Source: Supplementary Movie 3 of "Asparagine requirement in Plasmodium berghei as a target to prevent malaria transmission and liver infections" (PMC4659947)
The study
The authors delete the parasite's asparagine synthetase gene (PbASKO parasites), lower asparagine in the host mouse's blood by injecting the enzyme L-asparaginase, and examine blood, mosquito and liver stages of the parasite.

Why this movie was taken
It is one of a set of live recordings of blood used to check exflagellation of male gametocytes; the set covers wild-type and knockout parasites, with and without asparaginase. Here the mouse was infected with PbASKO and given three doses of asparaginase (days 5, 6 and 7). On day 8 its blood was diluted in exflagellation medium and filmed at once. An exflagellating male gametocyte is recognised as a wriggling cell with attached flagella. Single panel, bright field, 60x objective, no stain or fluorescent marker, 2 x 2 binning. 300 frames, 20 ms apart according to the methods, about 6 s in all. No clock, scale bar or labels; individual gametocytes are not marked.

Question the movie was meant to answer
Do male gametocytes in this blood exflagellate or not?

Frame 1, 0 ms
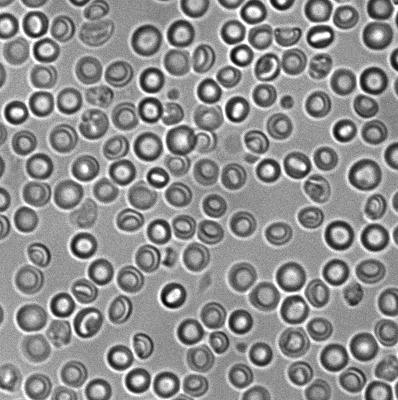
This is mouse blood carrying *Plasmodium berghei* that lacks asparagine synthetase. Most of the parasites in such blood multiply asexually inside red cells, while a few become male or female gametocytes, which wait there for a mosquito. From other work, a drop in temperature together with xanthurenic acid or raised pH, which exflagellation medium imitates, triggers cGMP and calcium signalling in the male. It then replicates its genome three times, assembles axonemes in its cytoplasm, escapes the red cell and releases up to eight flagellated gametes, typically within 10 to 15 minutes (PMC2944832). Many cytoskeletal proteins it uses are already abundant in the resting gametocyte (PMC5457135), so asparagine could matter while the male matures in the mouse as well as during the burst itself. This parasite cannot make its own asparagine, and asparaginase should have depleted the supply in host plasma, so the test is whether males can still complete exflagellation.

At this moment the blood is mainly separate, intact red cells, many with smooth outlines and a pale centre. Scattered cells have mottled, granular interiors and are probably parasitised, although without stain I cannot assign stage or sex. The small free bodies may be platelets or cell fragments. No cell carries an unmistakable flagellum, but gametes are thin and a still cannot show beating, so exflagellation remains undecided; wriggling that shakes neighbouring red cells would reveal it.

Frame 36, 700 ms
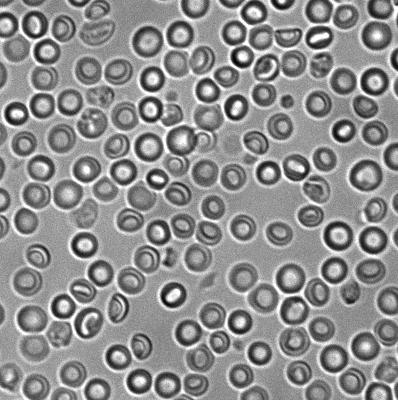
No male is visibly exflagellating over these 700 ms. The red cells only jostle, shifting by about a twentieth of their diameter and rocking slightly. One near the lower left turns more edge-on. Touching cells tend to shift together, but cells further apart move without a shared direction, which fits Brownian motion in a nearly still suspension. The mottled, probably parasitised cells keep their places and broad internal pattern, and none sprouts a filament or drags its neighbours.

Beside a tilted red cell near the right edge, a small bright body comes into view within the first half second and stays against the cell's rim. It does not lash or pull the cell, so it is probably a platelet, vesicle or fragment drifting into focus rather than a gamete.

In other work, swimming male gametes beat about five times per second in a fast mode and once per second in a slow one (PMC4150949), and budding gametes beat vigorously, so an active male would probably have begun to jerk the cells around it. This quiet therefore weighs against exflagellation in this field, but it does not show why. Males may be blocked by lack of asparagine, absent from this field, or not yet finished with genome replication and axoneme assembly, since filming began right after dilution.

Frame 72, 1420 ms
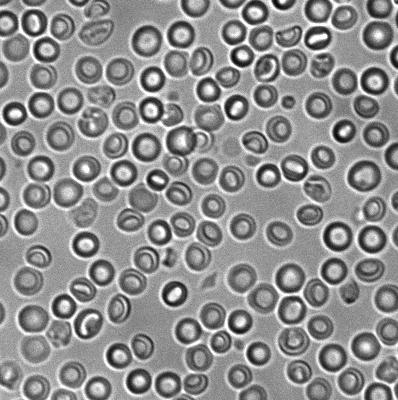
The blood still shows no exflagellating male: no cell grows a lashing filament, and no red cell is jerked about. The red cells creep by a small fraction of their diameter, and a folded or cup-shaped one near the top edge tilts. Their average displacement is close to zero, so the suspension is hardly flowing, and the small shared movements of some neighbours need only contact or the fluid between them. A beating gamete would instead give abrupt, repeated tugs centred on one cell.

The mottled, probably parasitised cells stay put and largely keep their internal pattern. The bright body near the right edge remains beside its red cell without lashing. The other small free bodies, perhaps platelets, only turn or drift in and out of focus, as passive particles would.

The quiet has now lasted 1.4 s, long enough for about seven beats of a gamete in its fast mode, though only one or two in its slow mode (PMC4150949), so active exflagellation here is less likely. It says nothing about males still preparing their gametes, so asparagine shortage remains only one possible explanation.

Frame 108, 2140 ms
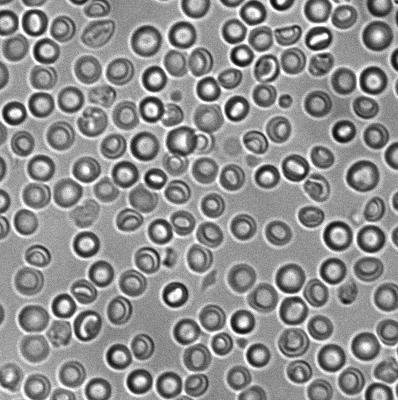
The blood remains passive, with no male seen exflagellating. Red cells still shift by only a small fraction of their diameter and rock in place, and neighbours often move in different directions. These small displacements do not build into a steady drift, so thermal motion probably dominates. The bright body near the right edge now comes away from its red cell and dims as it drifts out of focus, a short, unpowered excursion that trails no visible filament.

The small angular bodies between the red cells, including a spindle-shaped one, tilt slightly but neither undulate nor travel. They are too short and stiff to look like gametes and are more likely platelets seen at different angles.

Two granular cells look different while staying close to where they were. One near the top edge, to the right, gains a darker patch at its rim, and the dark one toward the right edge shifts its grains slightly. If they are parasitised, the dark material could be haemozoin, but slow turning or a focus change would explain both, and no filament emerges.

At 2.1 s, the case against active beating in this field is a little stronger, but its cause is still unresolved.

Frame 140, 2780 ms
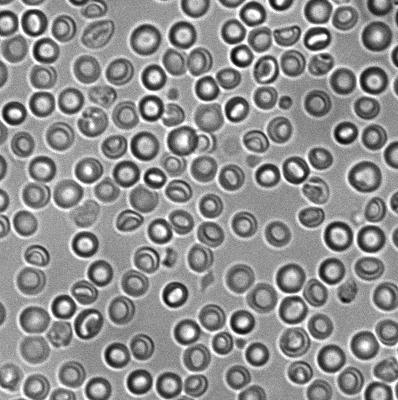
The blood is still passive at 2.8 s, with no male exflagellating. Red cells move only a small fraction of their diameter, and neighbours that touch stay in touch, with no cell being tugged repeatedly. One of the small free bodies, probably a platelet, shifts a little further than most red cells, and the spindle-shaped one tilts and looks shorter. Small particles diffuse faster than large ones, so this fits thermal motion and needs no motor.

The best candidate to check is a cell right of centre, touching a red cell, with a curved dark band inside it. The band changes slightly in sharpness and shape but stays within the cell outline and does not sweep back and forth. It is probably a membrane fold or an intracellular parasite seen at changing tilt; a beating axoneme would probably have bent visibly by now.

The quiet still cannot separate blocked males from absent or immature ones.

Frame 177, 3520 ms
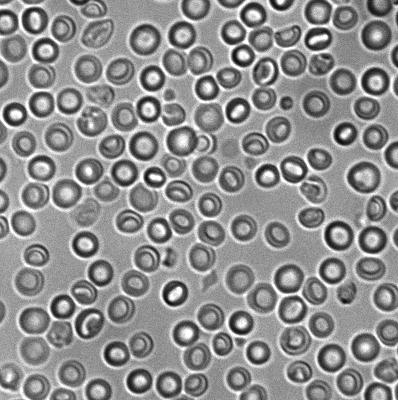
The blood stays passive through 3.5 s, with no male seen exflagellating. The banded cell I singled out and the red cell it touches shift slightly and stay in contact. The dark band remains inside the cell without sweeping, which weakens the case for a beating axoneme and favours a fold or a still parasite.

The clearest event is in the cup-shaped red cell near the top edge: the near edge of its rim disappears at about 3.0 s, so the cell looks like an open crescent, and returns by 3.5 s. The cell hardly moves, extends no filament and does not pull its neighbours, so a concave red cell rocking through the plane of view is the likeliest cause, though its soft rim could also bend. The spindle-shaped body now looks more angular, as a flat platelet would when it turns. The granular, probably parasitised cells keep their internal pattern, with no filament and no tugging of neighbours.

The longer quiet adds modestly to the evidence against active beating in this field. A few seconds is still far too short to follow a male through genome replication and axoneme assembly, so blocked, immature and absent males remain indistinguishable.

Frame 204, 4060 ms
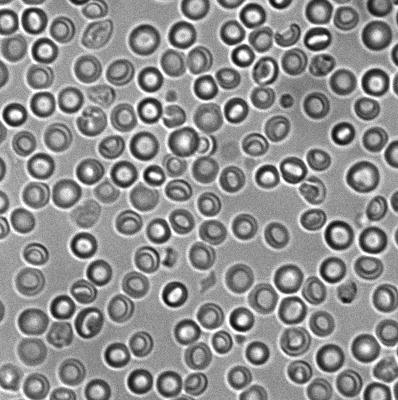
No male exflagellates over this half second either, and the blood still behaves as a passive suspension. Red cells shift by a small fraction of their diameter in differing directions. The large cell overlapping a smaller one near the centre keeps that overlap, without the repeated tugs a gamete would cause.

The clearest change is again in the cup-shaped red cell near the top edge, whose outline reopens into a crescent within about 0.1 s and then stays open. This second opening lasts longer than the first, so the change has no regular beat. It is probably a deformed, concave red cell rocking to a more side-on view; no filament extends from it and its neighbours are not pulled.

The banded cell and the granular, probably parasitised cells again show no sweeping motion. At 4.1 s, active beating in this field looks unlikely, but the frames still cannot reveal whether males are blocked, immature or absent.

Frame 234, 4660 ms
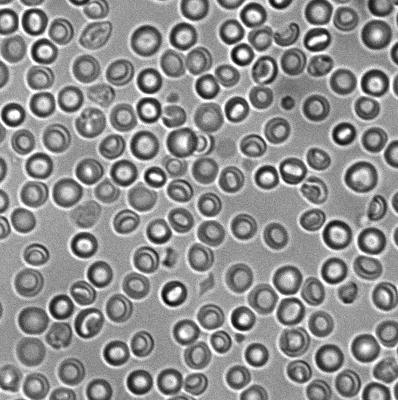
The blood stays a passive suspension through 4.7 s, and no male is seen exflagellating. Red cells again move only a small fraction of their diameter, gradually and in differing directions. The large cell near the centre still overlaps its smaller neighbour, with no abrupt or repeated tugging.

The most visible changes are small rotations. A red cell near the right edge narrows as it probably turns more edge-on, and the angular body, probably a platelet, tilts without travelling. The cup-shaped cell keeps its crescent outline throughout this interval. After its earlier opening and closing, this steadiness again lacks the rhythm of a flagellum and fits a deformed red cell rocking passively.

The dark granular cell toward the right edge now looks more compact and lobed, with its darkest patch less distinct, but it stays in place and puts out no filament, so turning is enough to explain it. Active beating in this field remains unlikely; whether males are blocked, immature or absent is still open.

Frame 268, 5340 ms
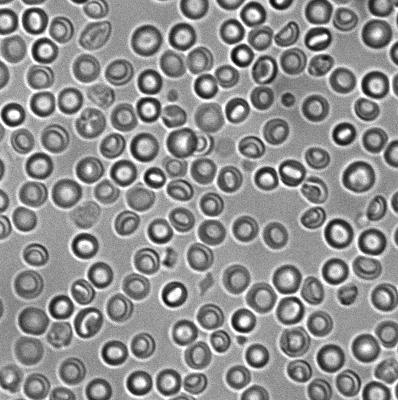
The blood is still a passive suspension at 5.3 s, with no male seen exflagellating. The clearest change is again in the cup-shaped red cell near the top edge: its open crescent closes at about 5.0 to 5.1 s into a compact oval with an internal fold. Each change of outline takes only about 0.1 to 0.2 s, but the open spells last very different times, under half a second and then about 1.4 s. This irregularity, with the cell staying in place and not pulling its neighbours, does not look like a gamete's repeated beat. A concave red cell rolling under thermal motion is the likeliest explanation, though bending of its soft membrane could contribute.

The banded cell keeps contact with the red cell beside it, and its dark band does not sweep. The granular, probably parasitised cells put out no filaments. This further supports the absence of active beating in this field, without showing whether asparagine shortage is the cause.

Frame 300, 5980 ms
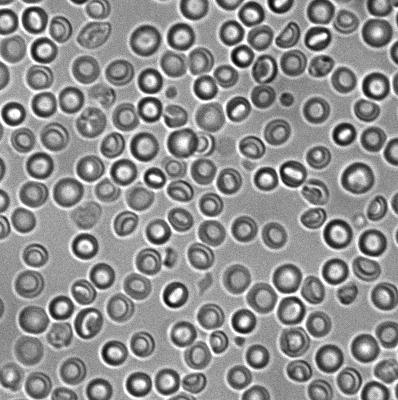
The recording ends with the blood still a passive suspension and no male seen exflagellating. Red cells move only a small fraction of their diameter. A small red cell above the banded one gradually gains a brighter, rounder centre, probably by tilting. Beside the side-on red cell near the right edge, the small body that earlier looked like a bright spot now becomes distinct as a pale ring and separates slightly from its neighbour. It drifts without wriggling and trails no visible filament, so it is probably a platelet, vesicle or red-cell ghost changing focus.

The banded cell keeps its contact, and its band only shifts slightly within the outline, so a fold or a non-motile parasite remains the best reading.

For this field, then, the answer is no visible exflagellation in 6 s. Companion recordings of untreated PbASKO and of asparaginase-treated wild type each contain a beating male with flagella, so neither losing the gene nor giving the enzyme abolishes exflagellation by itself. That fits a need for asparagine, but one field does not prove it: males could be absent here or still replicating DNA. Separating these would need gametocyte counts, many fields and matched times after activation.

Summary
Inside red cells, a few *P. berghei* parasites become male gametocytes. From other work, a male activated by mosquito-like conditions replicates its DNA, builds axonemes, leaves its host cell and releases beating gametes. These parasites lack asparagine synthetase, and asparaginase should have depleted the host's plasma supply, so protein synthesis could be limited, either while the male matures in the mouse or during the burst.

From 0 to 5.98 s the blood behaved as a passive suspension. Red cells moved about 4% of their diameter in each interval between notes and about 12% over the whole film, at most about a third. Their squared displacement grew nearly in proportion to time with almost no common drift, as thermal motion would give; touching cells tended to move together. Mottled, probably parasitised cells stayed close to their places and none showed a filament, although one near the top edge and a dark granular one toward the right edge slowly changed appearance, probably by turning. One cup-shaped red cell opened into a crescent at about 3.0 s, closed by 3.5 s, reopened by 3.6 s and closed again at about 5.1 s, irregularly and without disturbing its neighbours. A small bright body appeared beside a red cell near the right edge within 0.5 s, came away at about 1.5 to 1.9 s, stayed nearby and ended as a pale ring, with no visible flagellum.

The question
No male gametocyte visibly exflagellates in this field. At 20 ms per frame the recording is fast enough for beats of about one to five per second, and it shows no sustained centre of fast movement around any cell. Each of the four companion recordings, of wild type, untreated PbASKO, asparaginase-treated wild type and PbASKO given asparagine, has such a centre around a male. In the first three the male's body jumps about 0.8 to 1.3 pixels per frame, while cells here move about 0.2. In the asparagine-supplemented blood the male lies against a red cell and moves less, so a weakly beating male held that way would be harder to detect. The banded cell near the right keeps its contact with its neighbour throughout and is not a convincing active male.

The movie answers the question partly. Since males beat without the gene or with the enzyme alone, and again after asparagine is returned, the set fits a block caused by losing both sources of asparagine. One field of 6 s may still contain no mature male, an out-of-focus one, or one not yet ready, because exact times after activation are not given and the other fields may have been chosen for their active males. Counts over many fields at matched times are needed.

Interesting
1. Red cells differ widely in diameter. The large ones could be reticulocytes, released in response to anaemia and favoured by *P. berghei* (PMC9045723); tilt and focus contribute too. Moderate to low confidence. Test: reticulocyte staining with a parasite DNA dye, with and without asparaginase.

2. A few discs have very low contrast, including a faint one near the centre that persists throughout. They could be ghosts that lost haemoglobin through parasite egress or lysis on dilution, or cells out of focus. Low confidence. Test: focus series, haemoglobin absorption imaging, and uninfected blood in the same medium.

3. The small dark granular cell toward the right edge resembles in size and texture the free bodies of the exflagellating males in the companion recordings, yet it moves no more than a red cell. It could be a gametocyte, male or female, that has rounded up but carries no beating axoneme, or another parasite stage or a small white cell. If it is a male, it could be arrested before axoneme motility or simply not yet there. Low confidence. Test: a male-specific reporter, DNA content and tubulin staining over 20 minutes, and asparagine add-back to see whether exflagellation returns.

